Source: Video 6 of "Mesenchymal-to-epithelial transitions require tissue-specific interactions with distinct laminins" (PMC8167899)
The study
The authors use the embryonic midgut of Drosophila melanogaster to study how migrating mesenchymal cells become a polarized epithelium, and how the surrounding tissue and extracellular matrix bear on migration and on this transition.

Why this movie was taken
It is an example of the live recordings used to track migrating posterior midgut (PMG) cells, here in an embryo mutant for LanA, which encodes one of the two laminin alpha chains (LanA 9-32, an amorphic allele). Comparable movies were made of wild-type and other mutant embryos. Nuclei of PMG cells carry StingerGFP, a nuclear GFP driven by Gal4 (shown in white). Single panel, a single z-slice from a multiphoton stack (1.5 µm z-steps, 40x oil lens, 25 °C). The movie begins at the initiation of germband retraction, with frames taken every 2 min; no clock or scale bar is visible in the two frames seen. Figure images in the paper have anterior left; this is not stated for the movie.

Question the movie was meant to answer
How do posterior midgut cell nuclei move, in speed, direction and coordination with neighbours, in an embryo lacking LanA?

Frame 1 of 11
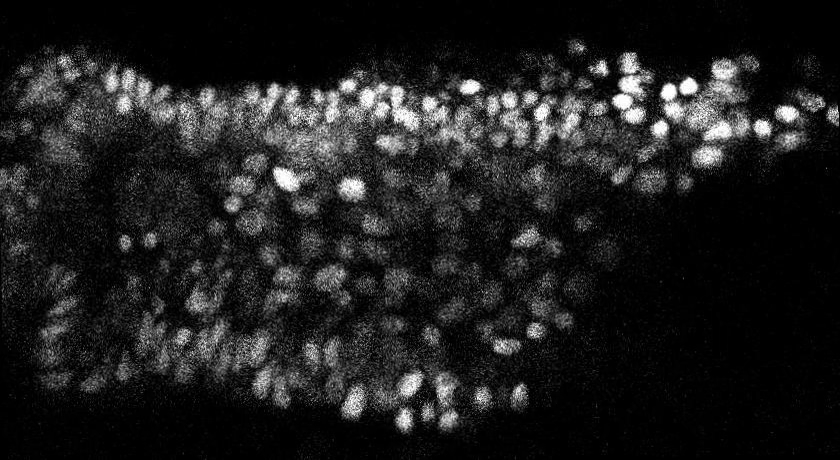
The posterior midgut (PMG) is caught early in migration, as germband retraction begins. In normal embryos these endodermal cells, freed by an epithelial-mesenchymal transition, advance as two lateral groups along the visceral mesoderm, later meet the anterior midgut, and form a polarized epithelium. The principal midgut epithelial cells lie against the mesoderm in two layers, sandwiching large-nucleus interstitial precursors that are loose, protrusive and dependent on them (PMC4557277). Laminin, a heterotrimer of α, β and γ chains, is part of the matrix between these tissues. LanA supplies one of the two possible α chains, so this mutant still has Wb-containing laminin. The test is whether cells keep their speed, direction and coordination when only that form remains.

Here the PMG cells already lie in two bands along the sides of the mass, probably the epithelial precursors, with dimmer, more scattered and on average slightly larger nuclei between them, probably mostly interstitial precursors. One band continues beyond the other as a narrow stream of bright, loosely spaced nuclei. This is probably a leading arm: with the germband still extended, migration along it points toward the embryo's posterior end. The shorter band may lag, or may simply leave this single optical plane. The layered arrangement shows that losing LanA has not prevented the cells from assembling, but one frame cannot reveal how they move. StingerGFP marks only nuclei, so protrusions and contacts with mesoderm go unseen.

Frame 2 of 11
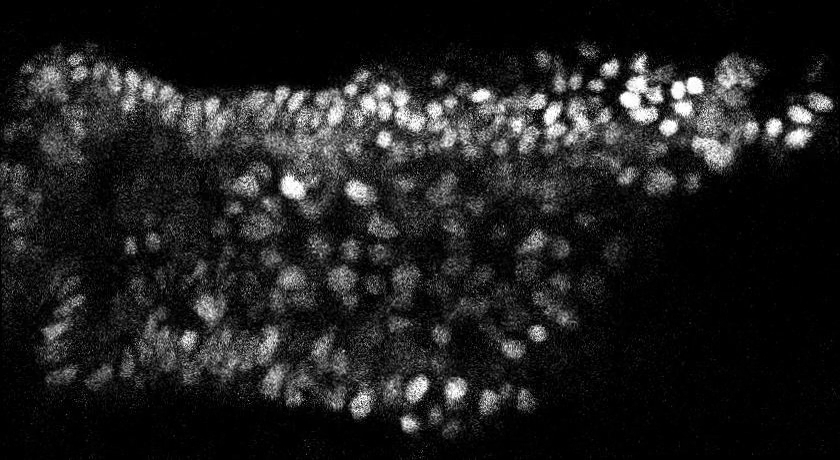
The PMG cells move forward as one mass, all toward the tip of the longer arm, but front and rear already differ in pace. Nuclei in both bands and in the dimmer region between them shift the same way within one interval. Neighbour relationships hold: the small cluster of bright nuclei in the leading arm travels with almost the same arrangement, its cells only slightly closer together.

Nuclei in the front of the longer arm advance about half to two-thirds of a nuclear diameter and those at the front of the interior and shorter band a little under half, while the rear moves only about a quarter. The mass is therefore lengthening along its direction of travel, though one interval cannot show that this lasts.

The shared direction, kept even by the interior cells, could come from carriage by the retracting germband with active crawling added. The front-to-rear difference is more than whole-embryo drift would give, since drift would shift every cell equally. Nuclear tracks alone cannot separate carriage from crawling. Without LanA, the cells still move together over this step.

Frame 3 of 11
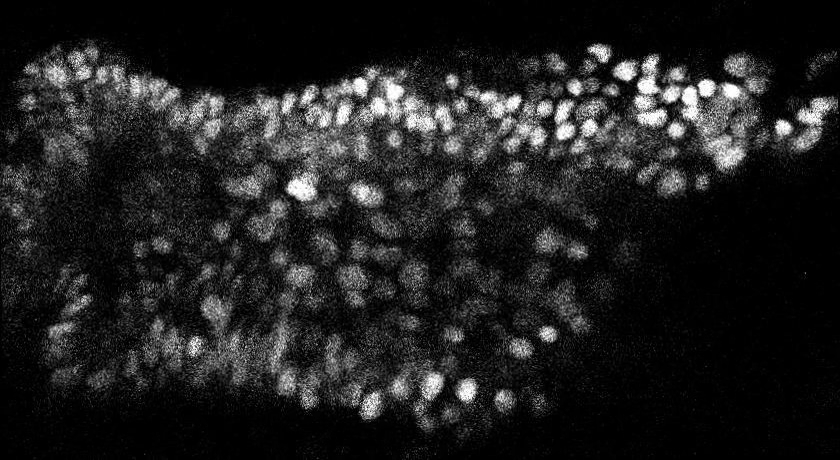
The PMG cells speed up slightly and keep moving together toward the tip of the longer arm, with little reshuffling. Nuclei in the arm and at the front of the interior advance by roughly two-thirds to three-quarters of a nuclear diameter. The front of the shorter band is now the fastest part, at about four-fifths. The bright cluster in the arm and the large pale nuclei beside it largely keep their places relative to one another, so neither group is clearly overtaking the other.

At the rear of the shorter band, several nuclei move only about a quarter to a third of a diameter. This repeat of the earlier lag strengthens the idea that the mass is stretching along its length: rigid drift would shift every cell equally. Pulling by the retracting germband, faster crawling at the front, or both could produce it.

An additional bright nucleus appears ahead of the cluster, probably by entering the optical plane, since no nearby cell is seen jumping forward. Without LanA, cohesion and a shared direction persist over this second step, but the cells' own crawling remains unseparated from tissue movement.

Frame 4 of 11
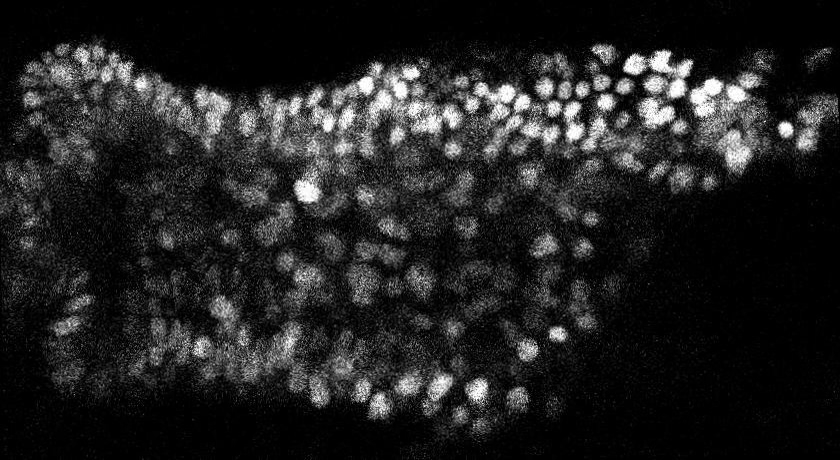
The PMG mass keeps its shared direction, but its parts now differ more in speed. At the front of the shorter band, nuclei advance about half a nuclear diameter, more than those at its rear, so this band continues to lengthen. In the longer arm the pattern reverses: the trailing bright nuclei move about half a diameter, while those ahead, including the isolated nucleus near the tip, move only about a quarter. The arm therefore packs slightly closer, and the earlier idea that the whole mass is stretching now fits only the shorter band.

Such differences argue against simple embryo drift. The arm's leading cells may be slowing, or the tissue beneath may be deforming unevenly; nuclei alone cannot tell. Neighbours mostly keep their order. Several nuclei behind the bright cluster sharpen or brighten, probably by moving into the optical plane rather than by division. Without LanA, directed, largely cohesive movement continues through this interval.

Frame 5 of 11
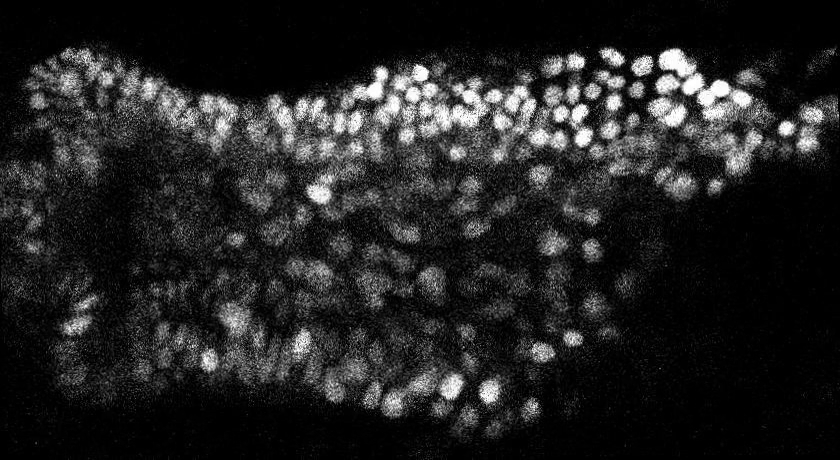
The PMG cells keep heading the same way, but the two arms now move at different rates. At the tip of the longer arm, the isolated bright nucleus and its close neighbours barely move, while the bright cluster behind them advances about half to nearly one nuclear diameter. The tip has slowed further since the last interval, so the arm goes on packing closer. The middle and front of the shorter band move about three-quarters to nine-tenths of a diameter, so this band gains on the arm's tip. Its rearmost nuclei make only about a third to half, so its stretching is stronger than before.

A near-stationary tip beside moving neighbours rules out whole-embryo drift as the main cause. The tip cells may be stalling, or turning with the germband around the posterior pole and so moving across this plane; in a laterally viewed control embryo, the leading PMG cells round the pole in this way during early retraction. Neighbours within the arm and interior largely keep their order, so cohesion persists without LanA. Nuclei brightening at the arm's outer edge were already faintly present, so they are probably entering the plane.

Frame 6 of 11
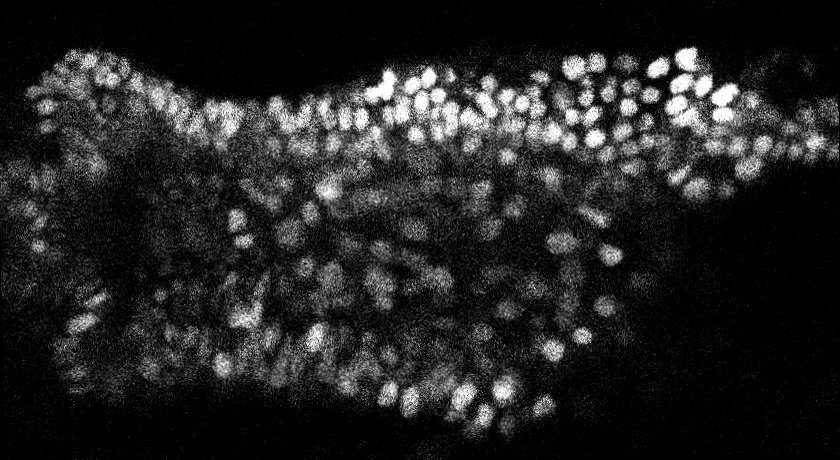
The PMG cells have sped up in the longer arm, where the rear is still closing on the front. Bright nuclei along the arm's outer edge move about one diameter, while those at the front of the bright cluster move about two-thirds, so the arm packs closer for a third interval. Nuclei behind the tip advance about half a diameter. The isolated tip nucleus has dimmed or left the plane, so whether it is still stalled cannot be judged.

The shorter band no longer outpaces the middle of the arm: most of its nuclei move about three-quarters to one diameter, as do the faster arm cells. The rearmost cells of the mass also quicken, to about half a diameter. Two interior neighbours at the leading edge separate, one moving more than twice as far as the other. That local difference is hard to explain by uniform carriage, and probably reflects individual crawling or uneven tissue deformation. Elsewhere neighbours mostly keep their order, so cells lacking LanA still advance in a shared direction, at uneven speeds.

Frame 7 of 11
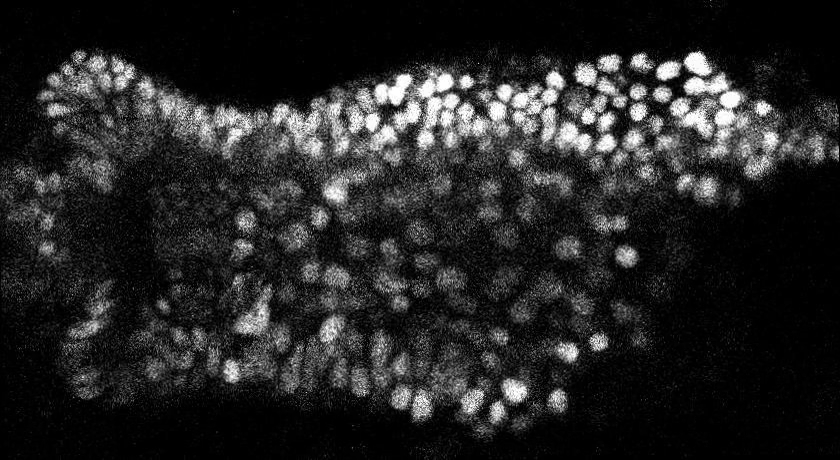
The PMG cells keep advancing together, and the clearest individual behaviour is at the interior's leading edge. The two neighbours that began to separate move apart again: the front one advances about three-quarters of a diameter, the one behind it only about a quarter. Repetition makes the difference more convincing, and probably means the front cell crawls faster or its surroundings deform locally.

In the longer arm, several mid-arm nuclei move nearly a full diameter, while most in the bright cluster ahead move about half to two-thirds and a few less. The arm thus packs slightly closer, with neighbours keeping their order. The foremost cells of the shorter band move as fast as the mid-arm ones. The rearmost cells, slow before, now move about half a diameter, so the lag is smaller.

One elongated interior nucleus becomes two adjoining spots; overlapping nuclei entering the plane or a division could explain this. Without LanA, cohesion and direction still hold, with uneven speeds.

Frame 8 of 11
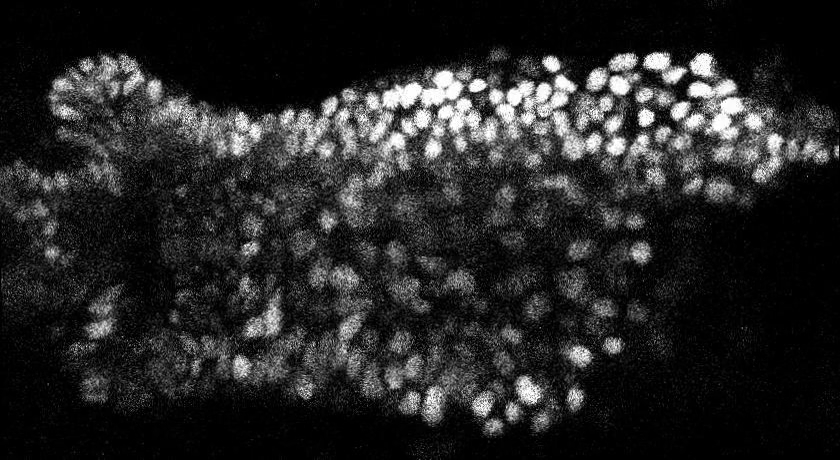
The PMG cells keep migrating together, but the two arms are changing shape in opposite ways. In the shorter band, nuclei near the tip advance about a full diameter and those behind about three-quarters, so its front is stretching again. In the longer arm, nuclei in the rear half of the bright cluster move about half to one diameter, while several near its front barely move or make only about a third. Compression has thus shifted forward, and mid-arm cells no longer clearly outpace those just ahead. The slow front may meet crowding, or its cells may be turning around the posterior pole with the germband, which would hide their movement in this plane.

The two adjoining interior spots move further apart, the front one faster. Separating daughters or independent neighbours would both fit, but without visible chromosomes division remains unproven. Bright nuclei newly seen along the longer arm's outer edge probably entered the plane. Without LanA, direction and neighbour order still mostly persist, with speed varying locally.

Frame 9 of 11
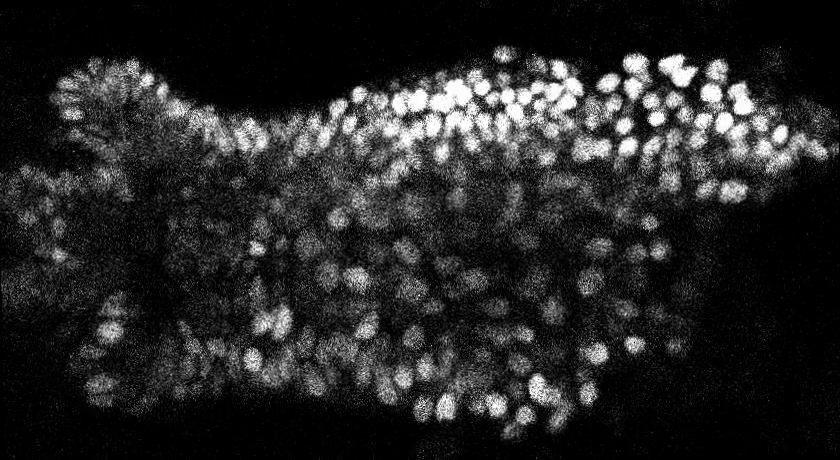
The cells at the leading edge between the PMG's two arms are now the fastest, so the front of the interior is gaining clearly on the longer arm and slightly on the shorter band. Most interior nuclei near the leading edge advance about one to one and a quarter diameters. The front of the shorter band moves about four-fifths to one diameter. In the longer arm, large bright nuclei along the outer edge make about four-fifths, most others about two-thirds, and those near its tip about a third. The rearmost cells make only about half, so the mass as a whole is lengthening again.

Interior cells faster than the longer arm argue against that arm simply dragging passive neighbours. These cells may crawl faster, or tissue beneath may move unevenly. A second nucleus now sits behind the bright leading interior one; it was faintly visible there before, so it probably entered the plane rather than arose by division.

In the arm, two outer-edge nuclei come into contact as the rear one closes the gap, a local compaction. Without LanA, shared direction and neighbour order still largely persist.

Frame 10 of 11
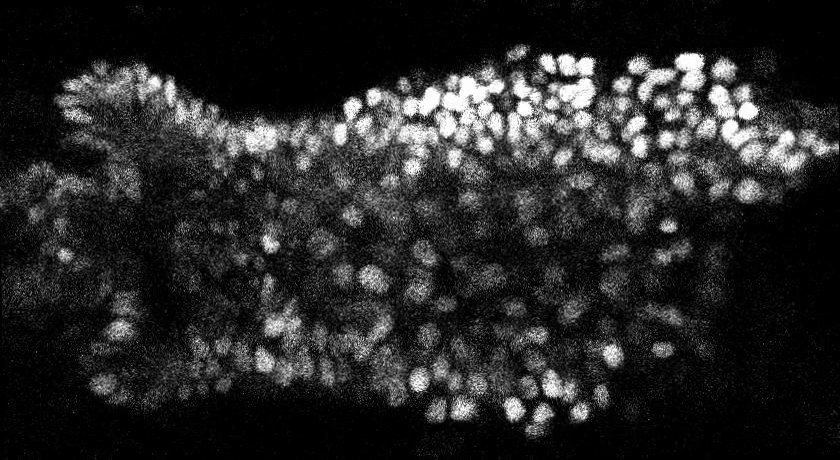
The PMG's interior front is still gaining on the longer arm, and the shorter band's front now moves just as fast. Nuclei at the leading edge of both advance about one diameter or more. Mid-arm nuclei mostly move about two-thirds to nine-tenths, and several in the front of the arm only about a third. The rearmost cells of the mass shift a little under half, so lengthening continues. This gradient fits faster crawling at the front or uneven deformation of underlying tissue, with the arm's front perhaps meeting resistance or turning out of the plane around the posterior pole.

Spacing changes locally. Where the interior meets the shorter band, two leading nuclei move more than one and a half diameters while the one behind makes about one, widening their gap. In contrast, two interior neighbours at the leading edge advance almost equally. The touching outer-edge pair in the arm now sits side by side because the rear nucleus has drawn level, a small rearrangement that uniform carriage would not produce. Without LanA, cells still share a direction, but keep less even pace and spacing.

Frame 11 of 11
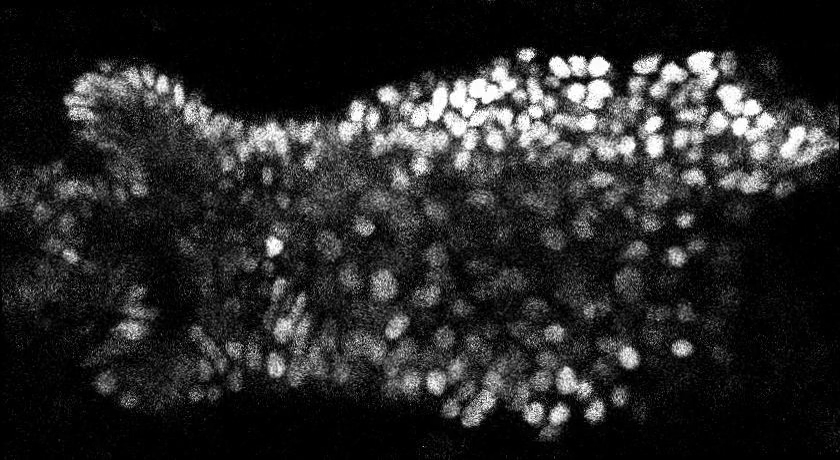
The PMG's shorter band still keeps pace with the fast interior, and both gain on the longer arm, though less than before. Nuclei in the front half of the shorter band and most at the interior's leading edge advance about four-fifths to just over one diameter. The arm's bright cluster has quickened to about two-thirds to nine-tenths, and only a few cells near its tip hardly move, so the arm's packing eases. The rearmost cells make about a third to half a diameter, so the mass keeps lengthening. The two leading nuclei where interior meets shorter band now advance only slightly faster than the one behind, so their spacing has almost stopped widening.

A rear member of an interior pair brightens while the pair moves as a unit, probably because it entered the plane.

Over these roughly 20 minutes, cells lacking LanA, presumably relying on Wb-containing laminin, hold a shared direction and mostly keep neighbours, at locally uneven speeds. Front-to-rear lengthening and advance resemble those of one wild-type embryo recorded the same way, so no gross slowing is evident. Uneven crawling, mesoderm deformation and germband retraction remain unseparated.

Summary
The PMG is a group of migrating endoderm cells that, in normal embryos, advance along the visceral mesoderm before forming an epithelium. In this LanA mutant, Wb-containing laminin presumably remains. At 0 min (frame 1) the cells already form two bands, probably epithelial precursors, around scattered cells that are probably interstitial precursors, and all move toward the longer arm's tip. Over about 20 min (frames 1–11), the fronts of the interior and of the shorter band advance roughly eight nuclear diameters (half-maximum width), the longer arm's middle and cluster about five to six, its front about four, and the rear about four, so that side of the mass lengthens.

Movement is slowest at first (0–6 min, frames 1–4), yet the front already outruns the rear. It then quickens modestly. The tip of the longer arm nearly stops while cells behind it close up (4–8 min, frames 3–5), and the arm's front half stays compressed in most later intervals. The shorter band outruns that tip from 2 min (frame 2); the interior front clearly outruns the arm's cluster from about 12 min (frame 7). Neighbours mostly keep their order. Germband retraction probably carries all these cells, with active crawling added.

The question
The movie answers partly. Direction is clear: nearly all tracked nuclei in both bands and the interior move the same way (frames 1–11). Coordination is substantial but imperfect: nearest neighbours share direction about as well as in a wild-type embryo recorded the same way, while local speeds differ and a leading interior pair separates, mainly over frames 5–7, then roughly holds its spacing. Speed rises from a median of about 0.4 to 0.7 diameters per 2 min.

By the same measure the median cell advances 5.7 diameters here, 5.0 in that wild-type embryo and 3.2 in a LanB1 mutant. So no gross slowing is seen without LanA, in keeping with caudal visceral mesoderm cells, which migrate normally without LanA but not without wb (PMC3174947). This is one embryo per genotype, in one plane, without a scale bar; a subtle defect needs many embryos, subtraction of germband movement and three-dimensional tracking.

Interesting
1. *The front outruns the rear.* The leading interior nucleus moves about 0.6 diameter per interval early and over one late, while the rear goes from a quarter to about half. The wild-type embryo shows a similar front-to-rear gradient, so it is probably normal stretching of the PMG. The gradient is fairly certain, its cause is not. Track PMG and mesoderm nuclei together in two colours.

2. *The longer arm thickens and its front slows.* Its bright middle grows from about three nuclei deep (frame 1) to four or five (frame 11), partly because nuclei brighten. Cells probably pile up where the arm rounds the posterior pole: in a laterally viewed control embryo, leading PMG cells crowd and turn there. Weak grip on the matrix or a plane shift could contribute. Confidence is moderate. Count nuclei in full z-stacks in wild type and in mutants with restored LanA.

3. *A rounded rear lobe sharpens.* Nuclei lining a curved rim behind the longer arm are faint in frame 1 and clear by frames 8–11. A similar lobe with elongated nuclei is present in the wild-type embryo from its first frame, so this is probably existing tissue near the hindgut junction coming into the plane, not early epithelium formed during the movie. Confidence is moderate. Stain with a hindgut marker and polarity proteins.

